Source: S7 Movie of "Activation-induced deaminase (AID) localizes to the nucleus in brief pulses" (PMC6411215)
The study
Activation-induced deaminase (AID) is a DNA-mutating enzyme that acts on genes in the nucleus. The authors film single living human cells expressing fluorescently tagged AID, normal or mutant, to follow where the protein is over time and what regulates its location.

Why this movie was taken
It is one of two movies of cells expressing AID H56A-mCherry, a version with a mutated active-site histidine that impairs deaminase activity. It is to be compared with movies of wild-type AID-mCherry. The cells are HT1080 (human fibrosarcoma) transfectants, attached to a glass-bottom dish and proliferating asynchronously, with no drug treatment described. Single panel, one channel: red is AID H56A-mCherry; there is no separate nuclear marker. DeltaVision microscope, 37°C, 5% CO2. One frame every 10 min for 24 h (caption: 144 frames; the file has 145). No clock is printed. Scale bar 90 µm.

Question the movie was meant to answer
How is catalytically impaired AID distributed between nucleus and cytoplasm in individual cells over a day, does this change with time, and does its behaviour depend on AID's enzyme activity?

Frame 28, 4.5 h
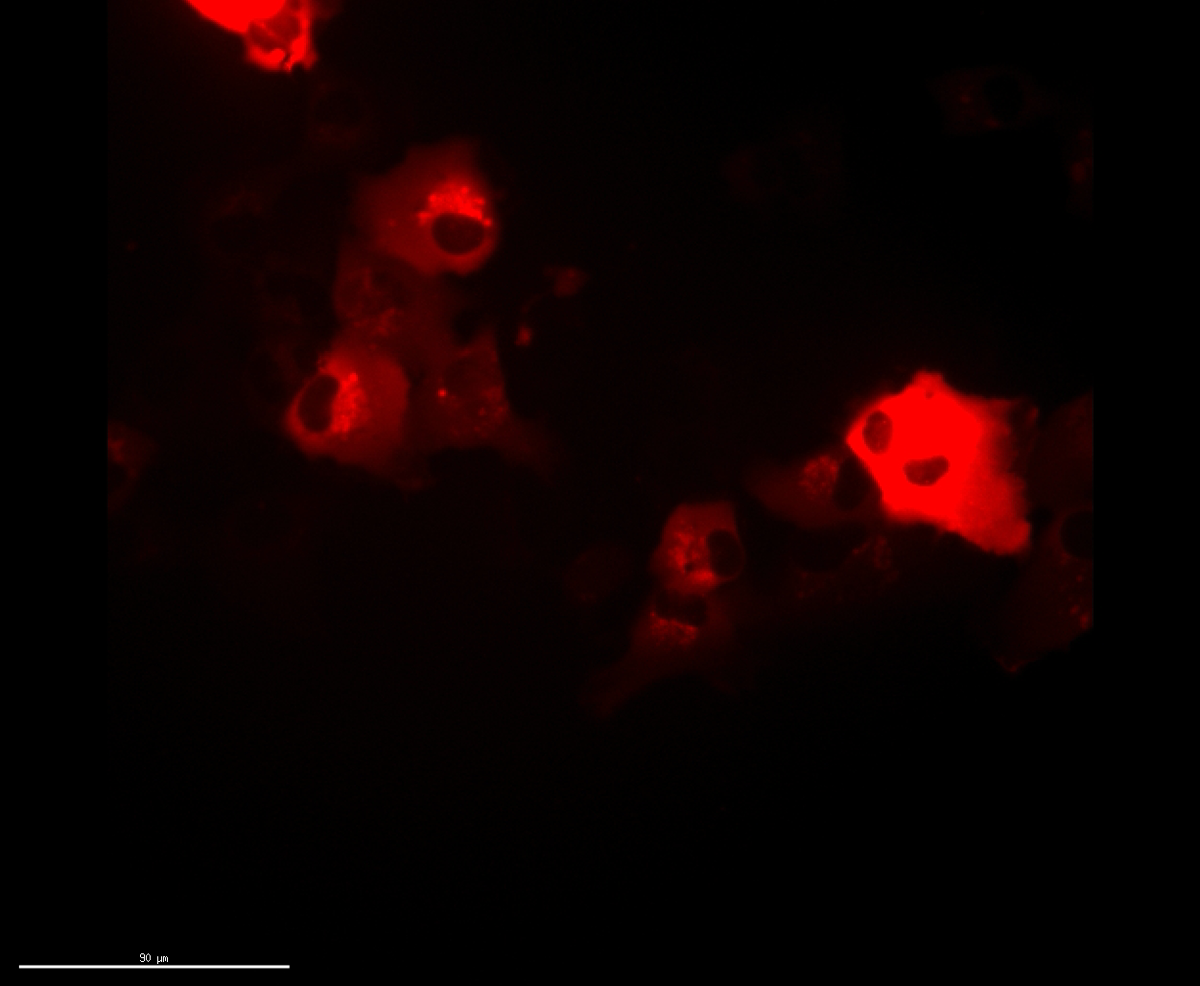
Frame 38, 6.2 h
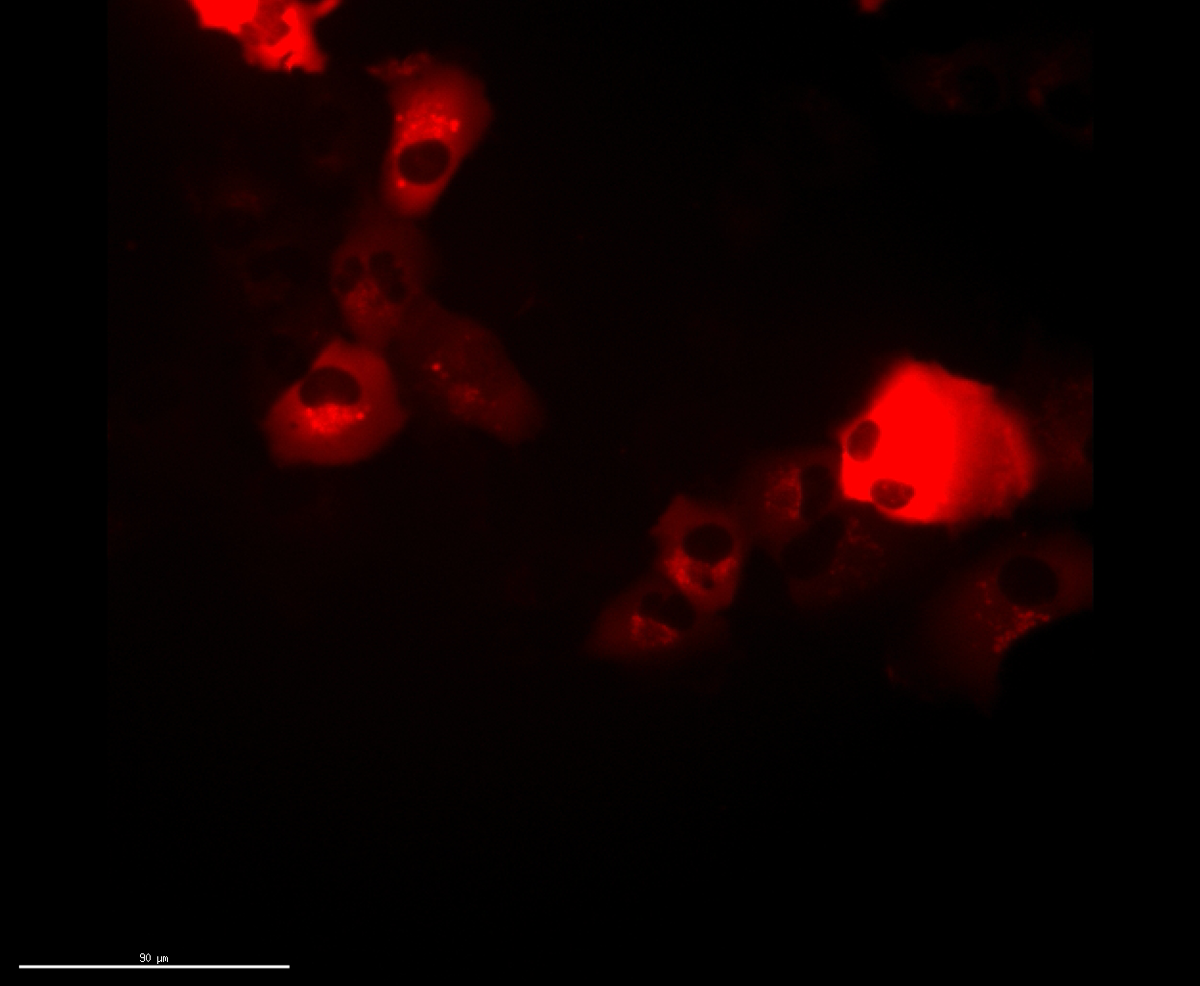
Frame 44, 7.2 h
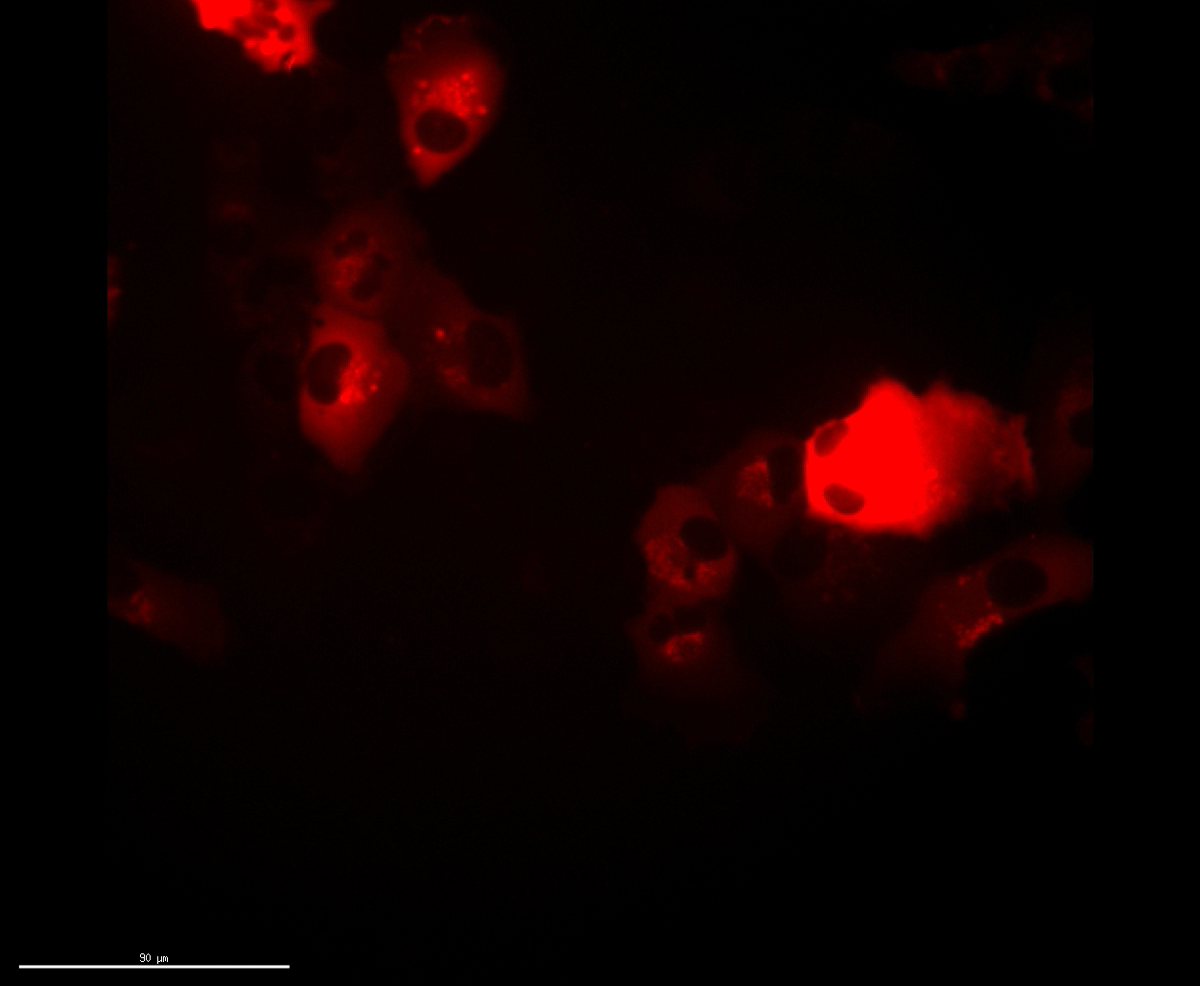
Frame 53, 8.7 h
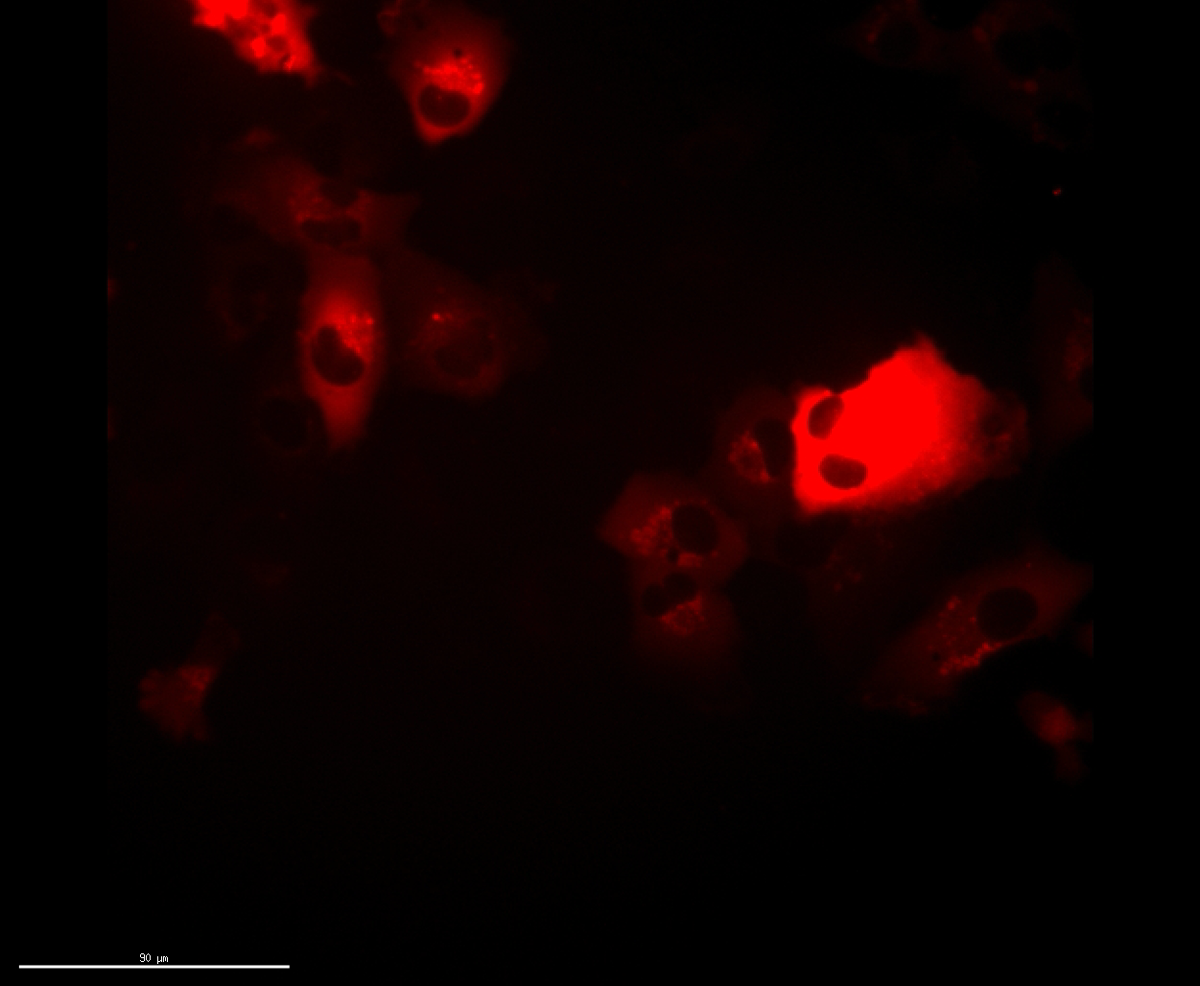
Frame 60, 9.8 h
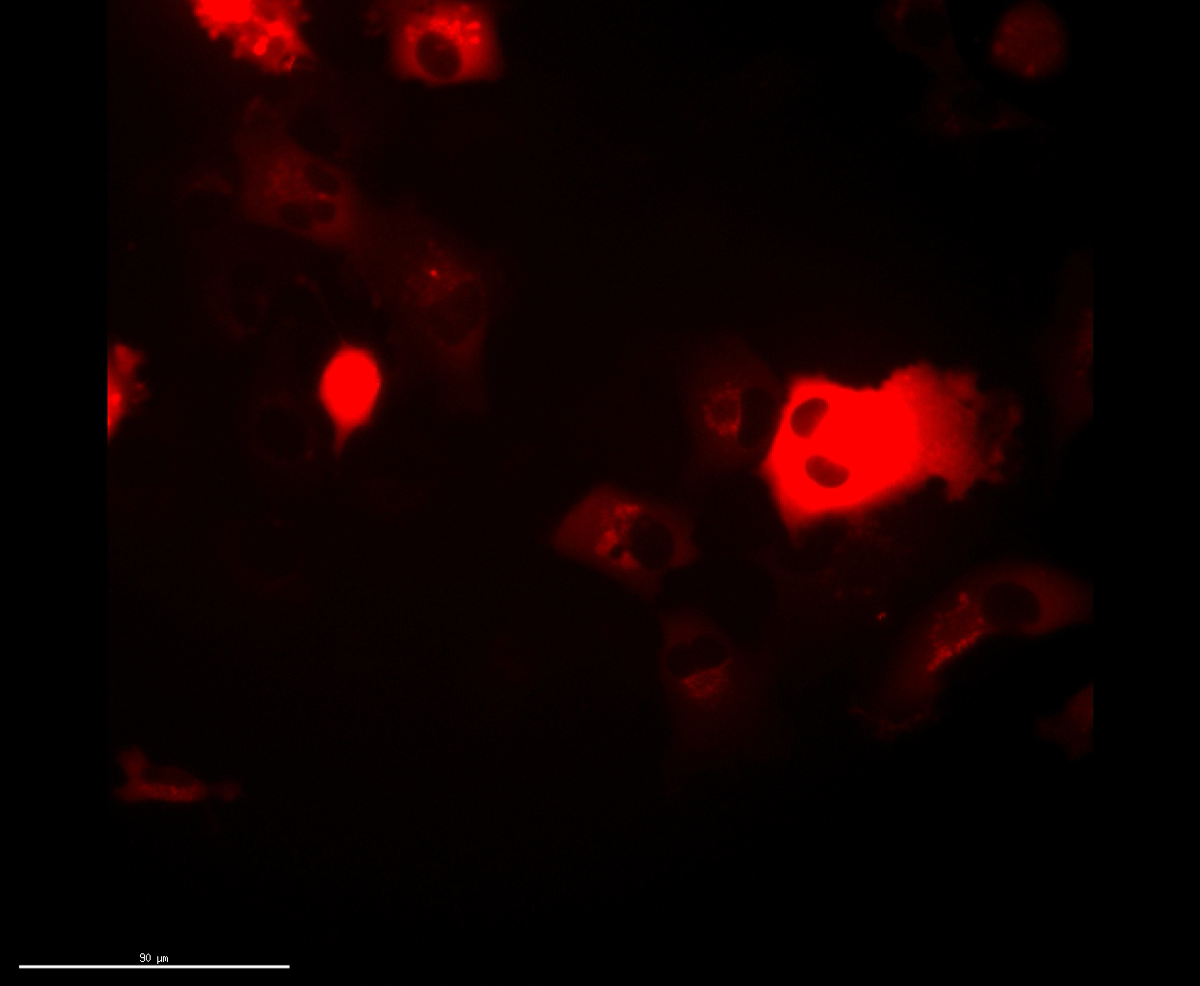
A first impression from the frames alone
A spread interphase cell fills its nucleus with AID H56A twice, about 1.5 h apart, and clears it each time. The frames show a dark nucleus up to 6.0 h and a nuclear-to-cytoplasmic ratio of about 0.9 at 6.2 h. The void recovers over 20 to 30 min and is sharp at 7.2 h. The nucleus fills again at 7.7 to 8.0 h and recovers from 8.2 h. Cell area and total fluorescence barely change and neighbouring nuclei stay dark, so rounding, synthesis and a field-wide focus shift explain it poorly. Inference: the cell admits short pulses of AID by a temporary win of import or release from retention, then export or nuclear degradation clears them. If so, the pulses do not need high deaminase activity. The alternative is repeated envelope leakage. The cell is dim and there is no nuclear marker, so this is one cell with two events.

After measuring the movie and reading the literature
Repeated nuclear filling: the paper's own example cell
One daughter cell's nucleus suddenly fills with the mutator protein AID and empties again four times, which the paper already reports using this very cell; whether the nuclear envelope briefly breaks is untested here, and in sister movies a nuclear marker clearly dropped in 6 of 10 pulses checked (3 of 6 cells).

The cause cannot be decided in this movie: S7 has one colour, no nuclear reporter and no z-stack. What is seen is real. In one dim daughter cell the nucleus is a dark void at frame 37, almost as bright as cytoplasm at 38, and dark again by about 41. It fills again at 47, and the void is visible from about 51. Nuclear counts rise 26->44 and 24->39 in single frames, then fall. The nucleus had also filled at frames 28 and 32: four events in about three hours. The neighbour does not fill at 38 or 47 and field sharpness is flat. Some measures fit less well: cytoplasm does not recover after 38-39, nuclear counts stay at 30-35 after the fourth event, and the neighbour control is weak at frame 32.

It is not new. The paper reports brief AID pulses, repeated in single cells and independent of catalysis. Fig 3C prints this cell and event, and a Fig 3A timeline with four pulses in one daughter and one in its sister is probably this lineage.

The reader prefers an import or retention pulse, with envelope leakage as alternative. As a proxy I followed nuclear markers in S2, S3 and S10 while AID-GFP entered. Of 10 checked pulses in 6 cells, 6 pulses in 3 cells showed a clear marker drop: four in one S2 cell (49->30; 48->33; ratios 0.76 and 0.70), one in S10 (57->42), one in S3 by eye. Four did not: S3 56->60 and 54->48 (borderline), S10 59->55 and 173->162. Non-event nuclei seldom fall below 0.89. In S2 the unrelated CDT1 marker appears in the cytoplasm and returns within 20 min, as rupture predicts and AID-specific transport does not.

Against a general claim, the automatic scan found marker ratios below 0.90 in only 6 of 45 flagged events; many flags were false but most were not inspected. The checked set is hand-selected and dominated by one cell. GFP bleed-through was not calibrated.

HT1080 cells are known to rupture spontaneously and repair, and nuclei with blebs can rupture repeatedly, so rupture would itself be an ordinary mechanism. S3 Fig, which plots pulse durations, was not opened because calls ran out.

Verdict: observation confirmed and already published with the same cell; mechanism undecided, rupture about 45%, AID-specific transport about 40%. An inert NLS reporter and a BAF marker imaged with AID H56A would settle it.

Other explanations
1. Regulated transport or release from retention, AID-specific (about 40% for this cell). For: 4 of 10 checked events without clear marker loss, including the S3 cell at frame 4 with none. Against: the S2 and S3 drops of the unrelated CDT1 marker. Small holes, bound marker, or GFP bleed-through hiding a drop could reconcile these; none was tested. 2. Cytoplasm sliding over the nucleus, thickness or single-cell focus (about 12%). For: no z-stack, slight blur at frames 38 and 47; it could also dim the nuclear marker. Against: CDT1 appears in S2 cytoplasm (2->6); flat field sharpness (field-wide only). 3. Mitotic envelope breakdown (<2%): no rounding or division at the four events. 4. Spliced frames or compression (<1%): neighbours move smoothly and the state lasts several frames. Export versus nuclear degradation versus re-compartmentalisation as the clearing route: untested (no inhibitor movie of these events).

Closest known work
PMC6411215 (opened, the source): same cell, same event printed, repetition plotted; it does not discuss rupture. PMC8657813 (opened in passages): nearest for the cause; HT1080 with mCherry-NLS shows spontaneous interphase rupture with reporter loss and return; no AID. PMC13761373 (opened in passages): nuclear blebs in MEF and HT1080, multiple ruptures; no AID. PMC4565580 (abstract only): AID nuclear stability. Left as new: nothing in the observation; only the suggestion that some AID pulses are ruptures, not found in checks (open titles and abstracts only).

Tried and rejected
Automatic N/C event finder over S2, S3, S10: of 45 flagged events only 6 had marker ratio below 0.90, and pooled medians were 0.93, 1.02 and 0.99, i.e. no overall marker loss. Many flags were plainly false (empty GFP rings giving infinite N/C, saturated cells), and the area filter can drop real ruptures, but most flags were not inspected, so this result counts against a general rupture claim. S2 frame 32 (0.93) and S3 frames 16 and 25 (1.02, 0.93), in cells that also had checked events, were flagged without marker loss and not inspected. GFP bleed-through into red was not calibrated. Second perinuclear estimate unreliable. Field-wide focus shift rejected.

